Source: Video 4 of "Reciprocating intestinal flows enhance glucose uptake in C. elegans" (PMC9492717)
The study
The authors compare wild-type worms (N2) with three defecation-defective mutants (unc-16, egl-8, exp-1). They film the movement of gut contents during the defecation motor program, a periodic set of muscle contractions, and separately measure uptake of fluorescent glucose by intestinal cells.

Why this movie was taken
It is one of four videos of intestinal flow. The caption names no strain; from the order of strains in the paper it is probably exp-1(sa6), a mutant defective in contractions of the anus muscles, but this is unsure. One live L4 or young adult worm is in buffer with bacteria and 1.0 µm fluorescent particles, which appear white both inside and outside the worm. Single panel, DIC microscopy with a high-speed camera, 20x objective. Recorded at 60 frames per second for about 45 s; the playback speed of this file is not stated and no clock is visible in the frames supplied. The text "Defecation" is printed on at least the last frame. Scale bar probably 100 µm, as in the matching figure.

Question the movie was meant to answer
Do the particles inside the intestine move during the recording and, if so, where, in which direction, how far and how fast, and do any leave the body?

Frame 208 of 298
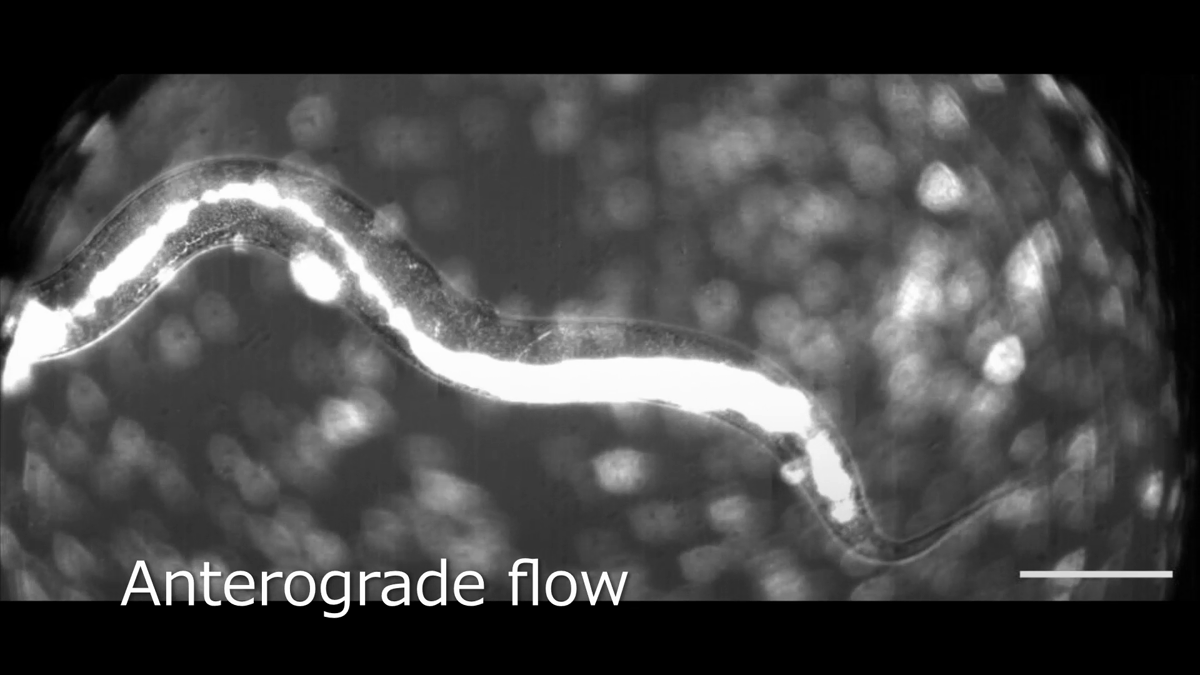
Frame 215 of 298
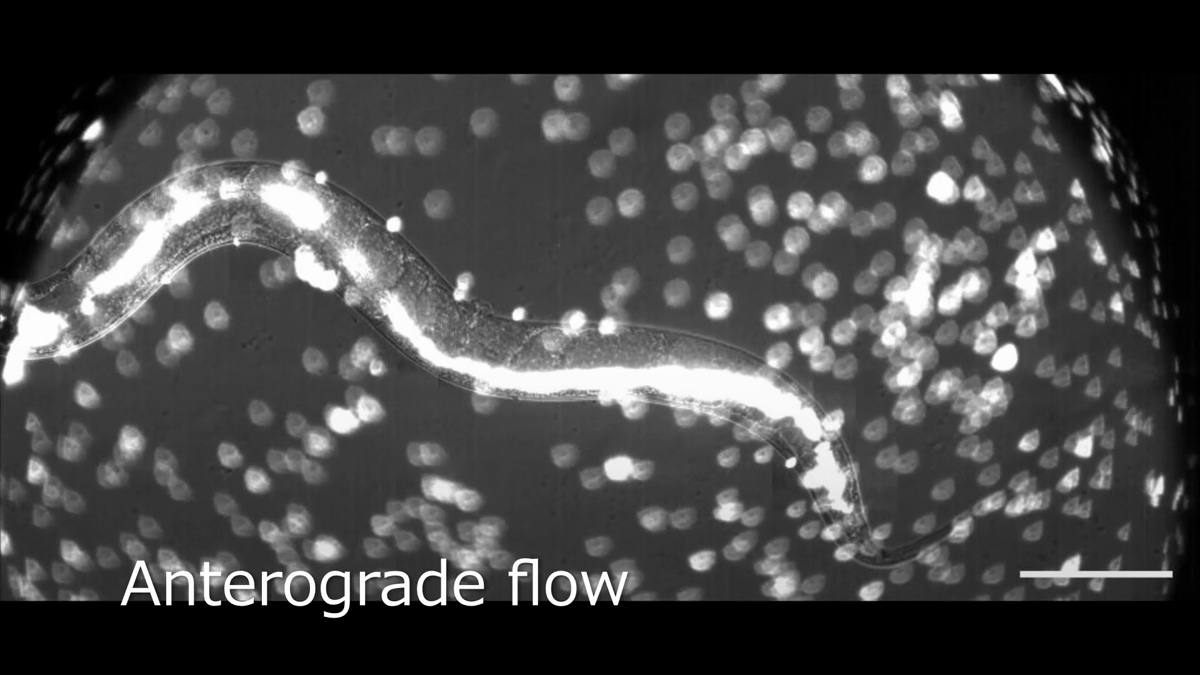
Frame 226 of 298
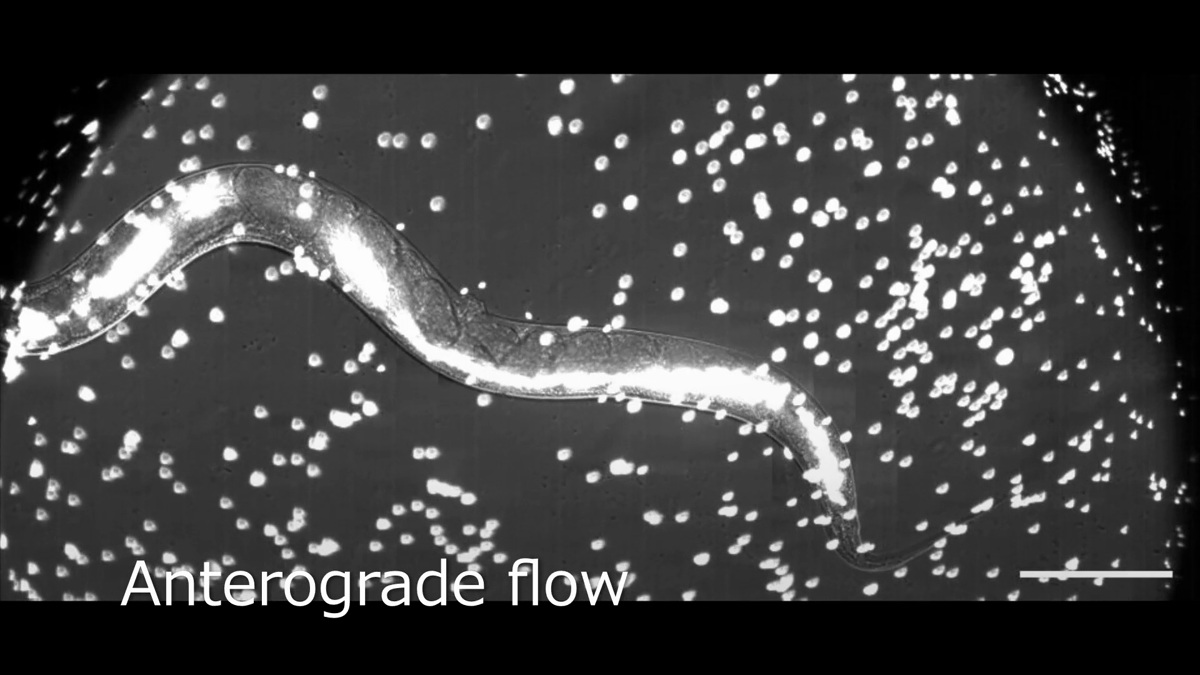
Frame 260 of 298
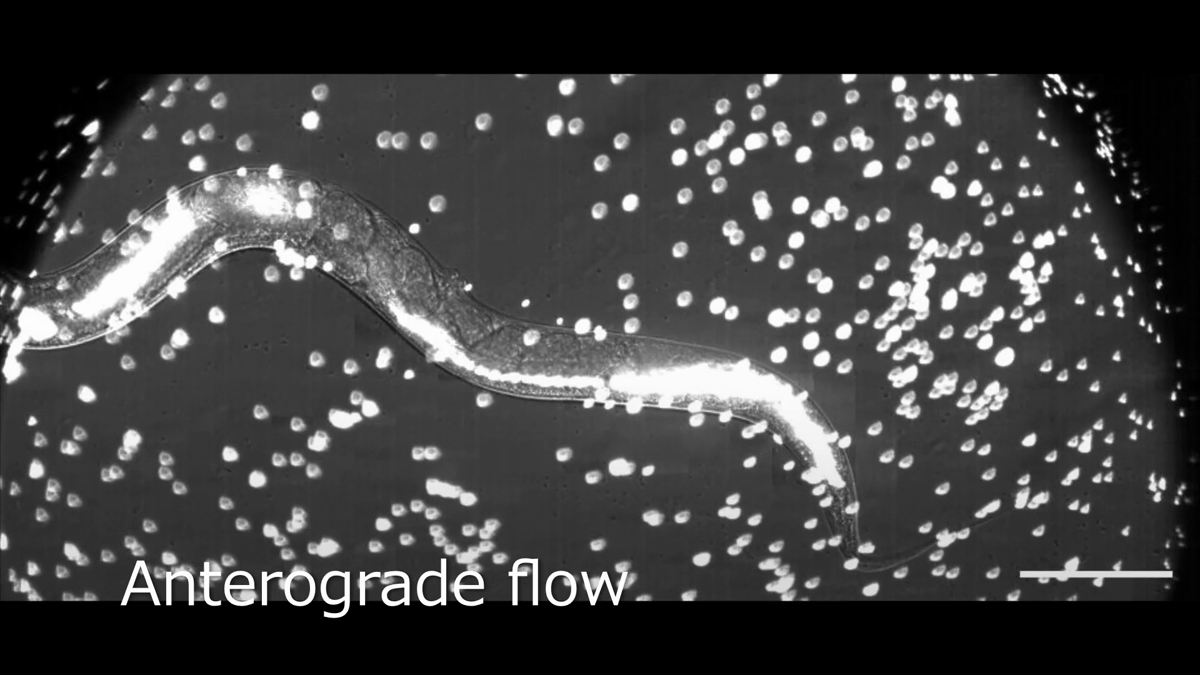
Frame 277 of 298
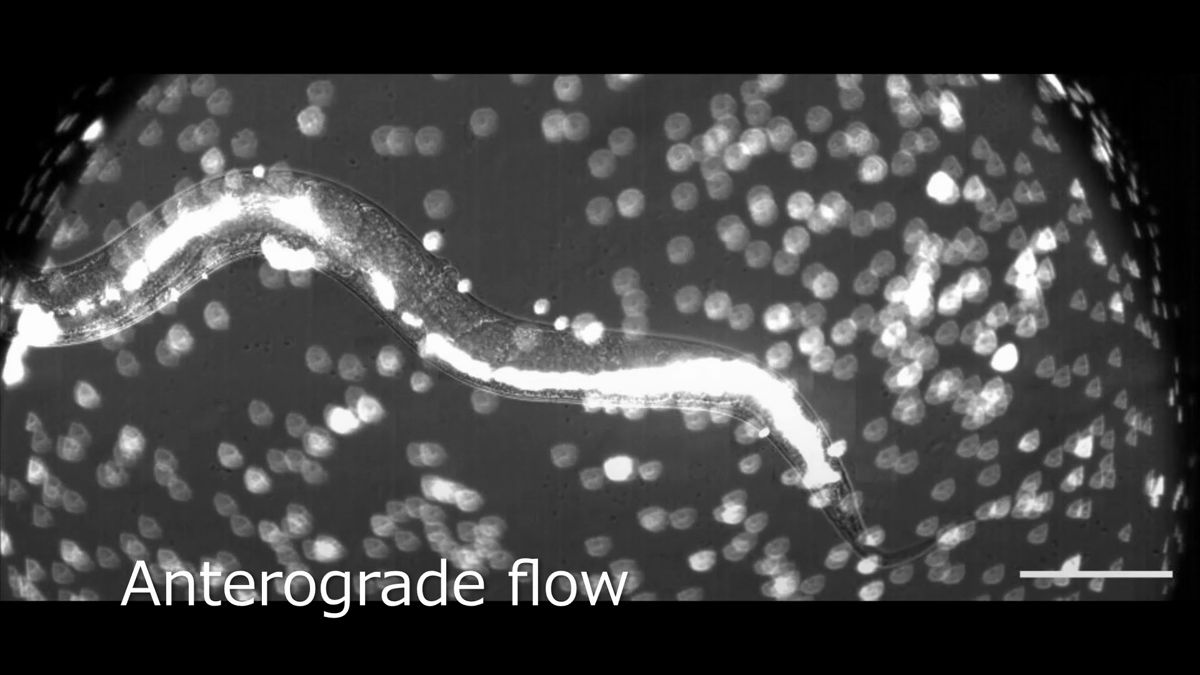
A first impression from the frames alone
Tailward transport pauses completely and restarts in several gut regions together. The contents lie nearly still against the body around frames 236-247, then the anterior reservoir and mid-body move tailward again, and for the first time food is cleared from just behind the pharynx. Passive recoil should decay steadily, so a restart suggests a second pressure event: an anterior body contraction, pharyngeal input, or release of a downstream block. In the wild-type program the anterior contraction follows the posterior one and precedes expulsion, so the second surge could be that step.

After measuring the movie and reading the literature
Worm gut flow nearly stops, then surges again
In one filmed exp-1 worm, gut contents flowing toward the tail almost stop for about a fifth of a second and then move again; one wild-type film shows a milder slow-down before a second surge, and the cause is untested.

First, what is missing. The cause of the restart needs pressure or lumen width along the gut, body length with the head in view, and many cycles; none can be had from these files. The evidence is one cycle in one exp-1 worm and one in wild type.

Worms empty their gut by a timed program: the rear body squeezes contents headward, they run back to the tail, and some are expelled. The source paper treats the tailward run as one step. The first reader saw it pause and restart.

The pause is real in this worm. The animal glides forward along its track, so I measured contents in a frame fixed to the body wall. A mid-body slug travels tailward at 6.5-8 px/frame, creeps at no more than about 1 px/frame in frames 236-247, and then its rear edge moves again at about 3-5 px/frame. The background is still and its blur steady until after the slug restarts. Mid-gut contents were already still from frame 220, so regions did not stop together. The rear gut is saturated and unreadable.

The restart is not 'together' here: mid-gut from 248, anterior plug from 252, reservoir behind the pharynx creeping near 257-263 and running after about 268. One measurement disagrees: windowed velocity at the slug's position stays near zero as it empties, so its restart rests on edge tracking.

In wild type, contents slow from 4-5 to about 1-3 px per original frame and surge at 9-13, nearly at once along the gut. This repeats the second surge but neither the stop nor the order. unc-16 showed no clear second surge (qualitative); egl-8 was not measured.

Cause: I saw no burst of shortening between anterior and middle gut; the apparent 2-4%/s is constant and near the method's bias. The method registers the large posterior contraction, roughly and with some inconsistent windows, but was never tested on a small anterior one, and the head end is unreadable. In wild type the surge precedes expulsion by about 2.4 s, whereas published anterior contractions fall near expulsion and can vanish in noise. Downstream release (about 0.4) and a weak anterior contraction (about 0.35) remain open.

The paper does not describe the event in what I read: velocities are time-averaged and Fig 4D skips from 3.47 to 4.63 s. Five searches found no report. A second surge fits the known multi-step program, so I rate it a modest new case.

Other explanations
1. Anterior body contraction (aBoc) as second pressure event, about 0.35. For: re-acceleration needs drive; restart in exp-1 is ~0.8 s before expulsion; published aBoc comes ~2.5 s after pBoc and near expulsion (PMC9120479). Against: no shortening burst between s=200 and 440; reservoir moves last; in N2 the surge (~1.6 s) is ~2.4 s before expulsion (4.08 s, Fig 4A). Small aBocs can be lost in noise, so this is not excluded.
2. Passive recoil in more than one chamber, or past a narrow neck, about 0.15. For: no contraction seen. Against: simple monotonic recoil does not fit near-zero velocity followed by a rise.
3. Pharyngeal input from the front, about 0.05. Against: reservoir just behind the pharynx moves last in exp-1. Pumping was not visible.
4. Focus, compression or gliding artefact, about 0.05. Against: static background, near-constant glide, slug and mid-gut restart before blur changes.

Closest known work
Nearest: PMC9492717 (source, opened): same films, tailward flow as one step with mean velocity. Left as new: a brief near-stop and second surge inside that step (near-stop in 1 worm; slow-down and surge in 2).
PMC9120479 (opened, passages): pBoc to aBoc ~2.5 s, aBoc nearly concurrent with expulsion, small aBocs sometimes lost in noise; no luminal flow in passages read.
PMC4657007 (opened, passages): automated body-length detection of contractions and their coupling to locomotion; no luminal flow in passages read.
PMC9374441, PMC6952083, PMC7035338: not opened, search hits only.
Five title-and-abstract searches of open papers gave no report of such a pause; that is weak evidence of absence.

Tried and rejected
Whole-frame difference: follows focus. Lab-frame kymograph and first velocity map: contaminated by glass-bound beads and gliding. Automatic slug edge before frame 224 and after 284 jumps between structures; not used. Automatic edge in a check locked onto a static mark and was replaced in a check. Windowed velocity in u 360-440 failed to show the slug restart. Velocities before ~216 (defocus) and aliased, sign-flipping N2 values after ~301 not used. Strain estimates before 216 and one at 281 (24.8%/s, caused by a single bad window) discarded. unc-16 not quantified; egl-8 kymograph not attempted. No statistics possible.

